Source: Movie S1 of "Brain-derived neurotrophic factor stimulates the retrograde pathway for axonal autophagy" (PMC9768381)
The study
The authors use live-cell imaging of cultured mouse neurons to test how brain-derived neurotrophic factor (BDNF) affects axonal autophagy, and whether autophagosomes carry BDNF along the axon.

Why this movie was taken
It is a control for the BDNF probe, BDNF-biotin coupled to streptavidin quantum dots (Qdots-605). A wild-type mouse cortical neuron, 8-9 days in culture, was transfected with the BDNF receptor TrkB fused to GFP and incubated with BDNF-Qdots for 3-7 h (short-term). One axon is shown in two greyscale panels separated by a yellow line: TrkB-GFP on top, BDNF-Qdots below, with the axon outline drawn in white. Retrograde (towards the soma) is to the right. Spinning disk confocal, one frame every 2 s for 5 min, played at 30X real time. Scale bar 3 µm.

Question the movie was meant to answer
How do TrkB-GFP and BDNF-Qdot signals each behave in the axon, do they move and in which direction, and do they coincide or stay separate?

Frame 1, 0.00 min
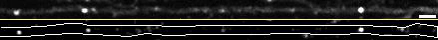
This is a stretch of cortical axon, roughly 75 µm long, in which the BDNF receptor TrkB and its ligand can be followed separately. BDNF binding normally activates TrkB at the axon surface and drives its endocytosis. From other neurons, it is known that ligand and receptor can then stay together in signaling endosomes, which dynein carries along microtubules toward the soma, while kinesins move other TrkB vesicles outward. The movie tests whether BDNF-Qdots behave like receptor-bound cargo: if the probe is faithful, the two signals should travel together.

After 3-7 h with ligand, TrkB-GFP is spread faintly along the axon, probably in plasma membrane and small unresolved vesicles, and is concentrated in three bright puncta. Each has a BDNF-Qdot spot at or near it, consistent with endosomes holding receptor and ligand. The most soma-ward pair coincides; in the two distal pairs BDNF lies about half a micron nearer the soma. Because the offset is not shared by all three, it may reflect carriers moving between exposures of the two channels, although separate neighbouring organelles could look the same. Dimmer Qdot spots lack an equally bright TrkB partner and may carry few receptors or be surface-bound probe. One frame cannot show motion or prove internalization.

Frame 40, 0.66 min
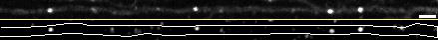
Two carriers holding both TrkB and BDNF ran toward the soma, which is what receptor-bound ligand in signaling endosomes should do. The leading one covered about 43 µm in 40 s and the one behind it about 32 µm, averaging roughly 1.1 and 0.8 µm/s, and neither visibly reversed. Such speed and direction fit dynein on the axon's microtubules; in sensory axons, BDNF-quantum dots move toward the soma at about 1.0 µm/s, and a dynein inhibitor blocks this [PMC9008462]. Each alternated fast runs, up to about 1.7 µm/s, with slower stretches, probably as motors detach or meet obstacles.

A third double-positive carrier entered from the distal side, hesitated, then sped up. TrkB and BDNF kept pace throughout. BDNF's small soma-ward lead occurs only in moving carriers, shrinks to nothing when the trailing one slows, and is absent from the stationary pair, so sequential exposure now explains it better than separate organelles.

That stationary pair stayed put, perhaps docked or lacking engaged motors. The dim BDNF spots drifted by no more than about a micron, fitting surface-bound probe or parked organelles.

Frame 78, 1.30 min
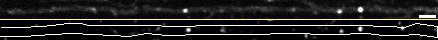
All three mobile carriers kept moving TrkB and BDNF together toward the soma, so ligand and receptor still behave as one signaling-endosome cargo. The leading one caught up with the stationary pair, merged with it briefly in both channels, then one double-positive carrier went on at about 1.2 µm/s and left this stretch. Another stayed at the original spot. The simplest reading is that the moving endosome passed a parked one without lasting fusion, although two such similar carriers could have swapped roles.

The middle carrier advanced about 25 µm in bursts, averaging 0.7 µm/s. The distal one crept at about 0.2 µm/s for 20 s, then switched to roughly 1 µm/s, probably as dynein engaged more fully or an obstacle cleared. Neither visibly reversed. BDNF's lead came and went on the same carrier, supporting sequential exposure.

Faint TrkB spots stayed in place, some without BDNF, so receptor lacking detectable Qdots persists in the axon.

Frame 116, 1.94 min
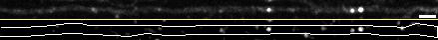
Both remaining mobile carriers were held up, and TrkB and BDNF stopped, restarted and even backed up together, stronger evidence of shared cargo than smooth runs alone. The trailing carrier ran about 5 µm in 6 s, then nearly stalled for some 13 s beside a dim stationary spot. It then restarted toward the soma at roughly 0.5 µm/s, leaving that spot in place. The spot contains faint TrkB as well as BDNF, so at least one dim Qdot site is probably a parked endosome with few receptors, not probe alone.

The middle carrier slowed to a crawl as it neared the bright parked endosome, inching forward about 1 µm over some 25 s. It came within about 0.7 µm of it, then slipped back about 0.8 µm in 4 s and stayed there. This is the first visible reversal, in both channels. The pair remained resolvable, so there is no sign of fusion. Stalling next to parked organelles suggests local crowding or a microtubule end; the slip could reflect brief kinesin pulling or elastic recoil once dynein lets go.

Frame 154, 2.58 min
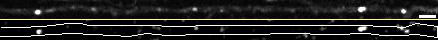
The parked endosome now looks like a place where carriers slow, wait and then pass, with TrkB and BDNF keeping company throughout. The waiting carrier sat about 1 µm short for more than 10 s, then merged with the parked endosome and emerged on its soma side at about 0.8 µm/s. Its BDNF signal was dim before and after, while the parked one stayed bright, which favours passing over fusion or swapped roles.

The trailing carrier ran at up to 1.3 µm/s, then crawled at about 0.1 µm/s near where its predecessor had stalled. It now overlaps the parked endosome and extends onto its soma side, so it is probably passing, though contact or fusion is not excluded. Repeated stalling at one site suggests a local obstacle or microtubule end, with dynein probably re-engaging or switching tracks.

A new double-positive carrier with little BDNF covered about 34 µm at roughly 0.9 µm/s, and a brighter one has just entered distally, so supply continues. A much dimmer TrkB carrier also crept soma-ward from the distal end at about 0.5 µm/s with no detectable Qdots, the first moving exception to shared cargo.

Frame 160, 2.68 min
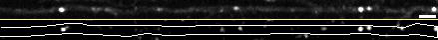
The trailing carrier and the parked endosome have come apart. The overlap left open earlier therefore ended in passing, or at most brief contact, rather than stable fusion. The two are now resolved in both channels: the brighter endosome stays at its site, while the dimmer carrier lies about 1.4 µm nearer the soma, creeping and then picking up to roughly 0.25 µm/s. Dynein is probably only partly engaged, or the carrier is still freeing itself from crowding. Its predecessor ran on at about 0.9 µm/s to the soma-ward end of this stretch.

The carrier with little BDNF accelerated to about 1.3 µm/s and crossed a dim parked TrkB- and BDNF-positive spot without slowing, leaving that spot behind. Parked organelles are therefore not always obstacles; the local track or motor state probably matters too. The distal carrier barely moved for 2 s, then ran at around 1 µm/s.

BDNF leads TrkB most on fast carriers and not on the creeping one, again fitting sequential exposure of shared cargo.

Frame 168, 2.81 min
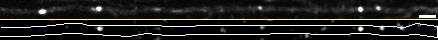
A bright TrkB carrier without detectable BDNF-Qdots has entered from the distal axon, a far clearer exception to shared cargo than the dim TrkB carrier that crept in earlier. It is among the brightest TrkB spots, yet no matching Qdot signal appears in any frame as it runs about 7 µm toward the soma at roughly 1.2 µm/s. Retrograde transport of TrkB therefore does not require visible probe. The receptors may have internalized without ligand or with unlabelled BDNF, or the Qdots may be too few or blinking.

The double-positive carriers remain paired. The distal one paused briefly, then ran at about 1.3 µm/s past a faint stationary TrkB spot. The one with little BDNF nearly stalled for about 4 s after a fast run, then restarted. The carrier beyond the parked endosome crept before accelerating to about 0.5 µm/s, probably as dynein engaged more fully. BDNF's lead vanished in pauses and generally returned with motion. The parked endosome stayed put, and the earlier leader left at the soma-ward end.

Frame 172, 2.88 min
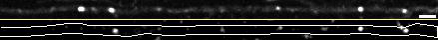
The TrkB carrier without BDNF-Qdots is now the fastest cargo in this stretch. It jumped about 4.5 µm toward the soma in one 2 s step, over 2 µm/s, then slowed to about 1.2 µm/s, and no Qdot signal moved with it. Continued absence makes brief Qdot blinking a less likely explanation, although unlabelled BDNF remains possible. Visible probe is clearly not needed for fast transport, which probably depends on how many dyneins are engaged and on a clear track. The carrier has halved its distance to the bright double-positive one ahead, which slowed to about 0.4 µm/s before picking up to 0.7 µm/s.

The carrier beyond the parked endosome has escaped its crawl and sustains over 1 µm/s. Its TrkB and BDNF passed a stationary Qdot spot lacking bright TrkB, which stayed behind, so that spot is separate, perhaps surface-bound probe. The parked endosome did not move.

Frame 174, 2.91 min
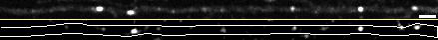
The carrier described as lacking BDNF-Qdots may carry a little after all. A faint Qdot spot, not evident there before, now lies about 0.7 µm soma-ward of its TrkB, much the same lead as on the fast double-positive carrier ahead. If that spot moves with the receptor, the carrier probably holds few or blinking Qdots, and the earlier "TrkB without BDNF" reading would need softening. One frame cannot exclude a dim stationary spot that the carrier is approaching.

This carrier ran at about 1.6 µm/s but stopped gaining on the bright double-positive one, which accelerated from about 0.7 to 1.7 µm/s, probably as dynein engaged more fully or its path cleared. The carrier with little BDNF ran at roughly 1.3 µm/s, with its dim Qdots still beside TrkB. The carrier beyond the parked endosome continued at about 0.9 µm/s, BDNF's lead widening to about half a micron. The parked endosome stayed put, so motility differs between carriers sharing this axon.

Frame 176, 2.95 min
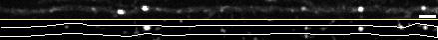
Whether the TrkB carrier first described as free of BDNF-Qdots carries a few remains open. The faint Qdot spot near it left its previous position, and a dimmer one now lies about 0.7 µm soma-ward of TrkB after the receptor ran roughly 3.7 µm. The same lead argues against one stationary spot in its path and would fit sparse Qdots on shared cargo. Yet other dim Qdots flicker in this stretch, and none was seen with the carrier before 2.91 min, so chance neighbours remain possible.

At about 1.8 µm/s, this carrier gained roughly 1 µm on the bright double-positive one, which slowed to about 1.3 µm/s as its BDNF lead shrank. Different speeds on one axon probably reflect each carrier's own dynein engagement or track.

The carrier with little BDNF slowed to around 0.9 µm/s, and its Qdots now overlap a dim stationary spot, so its ligand cannot be separated here. The carrier beyond the parked endosome continued at about 0.8 µm/s, still paired, while the parked endosome stayed put.

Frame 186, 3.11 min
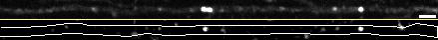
The faster TrkB carrier has probably overtaken the bright double-positive one, showing that endosomes in the same axon can move independently. It closed a gap of about 4 µm as the double-positive carrier slowed to roughly 0.6 µm/s. The pair then ran together at up to about 1.5 µm/s and merged for one frame before separating again. The bright Qdots, previously just ahead of the leading TrkB spot, now sit just soma-ward of the rear one. Their slower last step, about 0.8 µm/s, fits passing better than fusion, though ligand exchange cannot be excluded.

No Qdot signal clearly followed the overtaking carrier after 2.98 min, so sparse, blinking or no probe all remain possible.

The carrier with little BDNF stalled for about 4 s roughly 1 µm short of a dim stationary Qdot spot, then passed it with TrkB and its own Qdots still paired, probably as dynein re-engaged. The parked endosome stayed put; the carrier beyond it left soma-ward.

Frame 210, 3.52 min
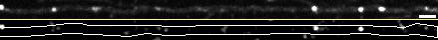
Overtaking is now clear: the TrkB carrier with little or no detectable BDNF-Qdot pulled about 12 µm ahead, while the bright Qdots stayed with the slower TrkB carrier behind. The two therefore passed without stable fusion or bulk ligand transfer. The faster one covered roughly 30 µm at 1.3 µm/s, with only doubtful faint Qdot signal. The double-positive one averaged 0.8 µm/s, nearly stalling for about 4 s and later reaching 1.6, and TrkB and BDNF changed pace together.

The carrier with little BDNF and then the overtaking carrier each briefly merged with the parked endosome and emerged soma-ward without a prolonged stall, leaving it in place. Slowing there is thus not obligatory; the obstacle probably depends on each carrier's track or motors, or is temporary.

A dim Qdot spot first seen just outside the axon crossed its outline and drifted about 2 µm distally without TrkB, so some dim Qdots are probably surface-bound or extracellular probe.

Two more TrkB carriers entered distally: the first ran soma-ward at 0.8-1.5 µm/s with faint Qdots slightly ahead, while the second, only just arrived, is bright for both. Ligand load therefore varies widely among retrograde TrkB carriers.

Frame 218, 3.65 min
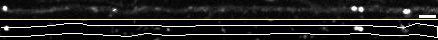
Ligand load and motility still vary independently between carriers. The newest distal endosome, bright for both markers, stalled after entering: it edged soma-ward, slipped back about half a micron over 4 s, then moved forward again. TrkB and BDNF moved together each time while the parked endosome stayed fixed, so this is local motion of shared cargo, perhaps from opposing motors or an elastic tether.

The carrier ahead of it ran at up to 1.9 µm/s, crossed a stationary TrkB spot without stopping, then slowed to about 0.7 µm/s. Faint Qdots mostly tracked about half a micron ahead, supporting sparse ligand on this carrier.

The overtaking carrier nearly stalled beyond the parked endosome, then reached about 0.8 µm/s. No Qdots followed it even when slow, strengthening the case for TrkB without detectable probe.

The slower double-positive carrier accelerated from 0.6 to 1.2 µm/s and is now about 1.2 µm short of the parked endosome, with no sign of braking. The carrier with little BDNF left soma-ward.

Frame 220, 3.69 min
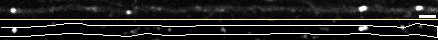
The slower double-positive carrier has reached the parked endosome without stalling. Their TrkB signals, resolved about 1.2 µm apart a frame ago, now form one elongated spot, and their Qdots overlap in step. The combined TrkB spot extends slightly soma-ward of the parked site, which suggests the carrier is already passing, as earlier ones did, but one frame cannot exclude contact or fusion.

The overtaking carrier sped up to roughly 1.1 µm/s and left a dim Qdot spot behind at its original place. That spot is therefore separate, perhaps surface-bound probe or a parked organelle, and the carrier still shows no detectable Qdots of its own.

The newest distal endosome ended its back-and-forth and ran soma-ward at about 0.7 µm/s with TrkB and BDNF paired, so its stall was temporary; dynein probably gained the upper hand or a tether released. The carrier ahead of it rose to about 1.2 µm/s, its Qdots too faint to assign here.

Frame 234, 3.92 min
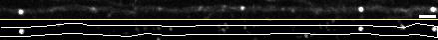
The slower double-positive carrier did pass the parked endosome: two bright TrkB spots, each with its own Qdots, were resolved by the next frame, so the merger left open earlier was not stable fusion. The parked endosome stayed fixed, while the carrier ran about 11 µm soma-ward at roughly 0.9 µm/s, crossing a stationary Qdot spot, and has reached the end of this stretch. The overtaking carrier left ahead of it without clear Qdots.

The carrier with sparse ligand covered about 20 µm at roughly 1.4 µm/s. A faint Qdot spot kept about 0.3-0.6 µm ahead in most frames, so it now looks like genuine low-ligand cargo.

The newest distal endosome's recovery did not last: it paused again, then crept at about 0.1-0.2 µm/s, probably with weak dynein engagement. As it restarted, BDNF shifted forward while TrkB still sat at its old position, and TrkB matched it one frame later. That fits TrkB being exposed first, with both on one organelle.

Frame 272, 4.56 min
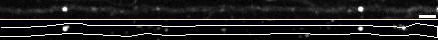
The carrier with sparse ligand completed its trip through this stretch, showing that a heavy Qdot load is not needed for steady retrograde transport. It covered about 33 µm at roughly 0.9 µm/s, varying between about 0.4 and 1.3, and emerged about 1.5 µm soma-ward of the parked endosome without a visible stall, leaving that endosome bright and in place. Faint Qdots lay beside or just ahead of its TrkB in nearly every frame, from entry to exit of this interval, so it is double-positive cargo with few Qdots.

The bright distal endosome broke out of its creep in bursts, after slipping back about 0.3 µm. It advanced about 8 µm in some 20 s, with single jumps near 0.9-1.0 µm/s between slow stretches of 0.1-0.6, then stood still for some 16 s. BDNF's lead grew to about 0.6 µm in the fastest step and vanished at rest. It stopped just under 1 µm short of a dim, flickering Qdot spot that had itself shifted along the axon, so a fixed obstacle there is uncertain and weak dynein engagement at least as likely. No new bright carrier entered distally, so supply arrives in bursts.

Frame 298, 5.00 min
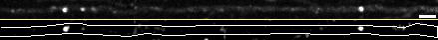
The distal axon has resumed sending TrkB carriers, and one overtook the stalled bright endosome, so the axon remains passable where that endosome is held up. The newcomer, a small TrkB spot, entered about 8 s before the end and ran some 13 µm at roughly 1.6 µm/s, first at up to 2.3. It came within about 1.6 µm of the endosome and was about 3 µm soma-ward of it 4 s later, having averaged about 1.2 µm/s while passing. Faint Qdots accompanied it in every frame where it was resolved, ahead of TrkB by up to about 0.9 µm when fastest and beside it at the end, so it carries sparse ligand. Dimmer TrkB spots followed distally, too faint to track reliably.

The bright endosome only jittered for the whole 26 s, its TrkB and BDNF still paired. The dim Qdot spot just ahead of it did not block the newcomer, so weak dynein engagement or a problem on its own track is now likelier than a general obstacle. The parked endosome also stayed put.

Overall, most conspicuous BDNF-Qdots travelled with TrkB toward the soma or paused with it, supporting the probe as receptor-bound cargo, while some TrkB carriers had little or no detectable ligand.

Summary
BDNF binds TrkB, normally triggering its endocytosis; in other neurons dynein then carries receptor and ligand somaward in signaling endosomes [PMC9008462, PMC10005780]. This axon behaved accordingly. At 0.00 min TrkB was diffuse along the axon and concentrated in three puncta, each with BDNF-Qdots. By 0.66 min two paired carriers had run somaward at about 0.8-1.1 µm/s, and more followed in bursts, pausing, restarting and occasionally slipping back by under a micron. One bright double-positive endosome occupied the same site throughout. Carriers slowed or stalled near it at 1.4-2.6 min, but later ones passed readily and separated, arguing against stable fusion. A dim TrkB carrier without detectable Qdots crept somaward from 2.2 min. From 2.7 min a bright TrkB carrier with little or no detectable Qdot entered and overtook a bright double-positive one, and the bright Qdots stayed with the slower carrier. The last bright distal endosome alternated between bursts, creeping and stalling from about 3.6 min, and a small TrkB carrier with faint Qdots passed it before 5.00 min. Motors and tracks were not imaged, so dynein's role is inferred.

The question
The movie answers this clearly for bright puncta and partly for dim ones. Conspicuous TrkB-GFP and BDNF-Qdot puncta coincided, moved retrogradely and paused together (0.00, 2.58 and 5.00 min). Their small offset grew with speed and vanished at rest, fitting sequential exposure rather than separate organelles. I saw no sustained anterograde TrkB run, only brief slips. Coincidence was incomplete: a bright mobile TrkB carrier lacked convincing Qdots (3.65 min, somaward of the parked endosome), others had faint signal that kept pace, and some dim Qdots lacked bright TrkB. One such dim spot drifted from outside the axon outline and about 2 µm distally at 3.1-3.4 min, suggesting probe not in a TrkB endosome. In the study's Qdots-only control movie, TrkB carriers moved but I found no convincing moving Qdot tracks with them. The probe thus behaves largely as receptor-bound cargo in this one axon, but colocalization does not prove binding, internalization or receptor activation.

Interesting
A bright double-positive endosome stayed parked for 5 min while others passed. It could be a docked local signaling platform, an endolysosome or an organelle lacking engaged motors. Its persistence at that site is certain, its identity unknown. Rab5, Rab7, LAMP1 and LC3 imaging, plus a phospho-TrkB sensor or staining, would help.

TrkB carriers moved well with very different Qdot loads, so heavy visible ligand seems unnecessary for transport. I am fairly confident, but blinking, unlabelled endogenous BDNF and TrkB-GFP overexpression complicate this. A BDNF scavenger, TrkB kinase inhibition, a non-blinking label and endogenously tagged TrkB would test it.

Carriers overtook one another, including a stalled bright endosome, suggesting that delays often reflect individual motors or tracks rather than blockage of the whole axon. Overtaking is clear; the cause is a guess. Super-resolution tracking with labelled microtubules, combined with acute dynein or kinesin inhibition, could separate track defects from motor competition or tethering.

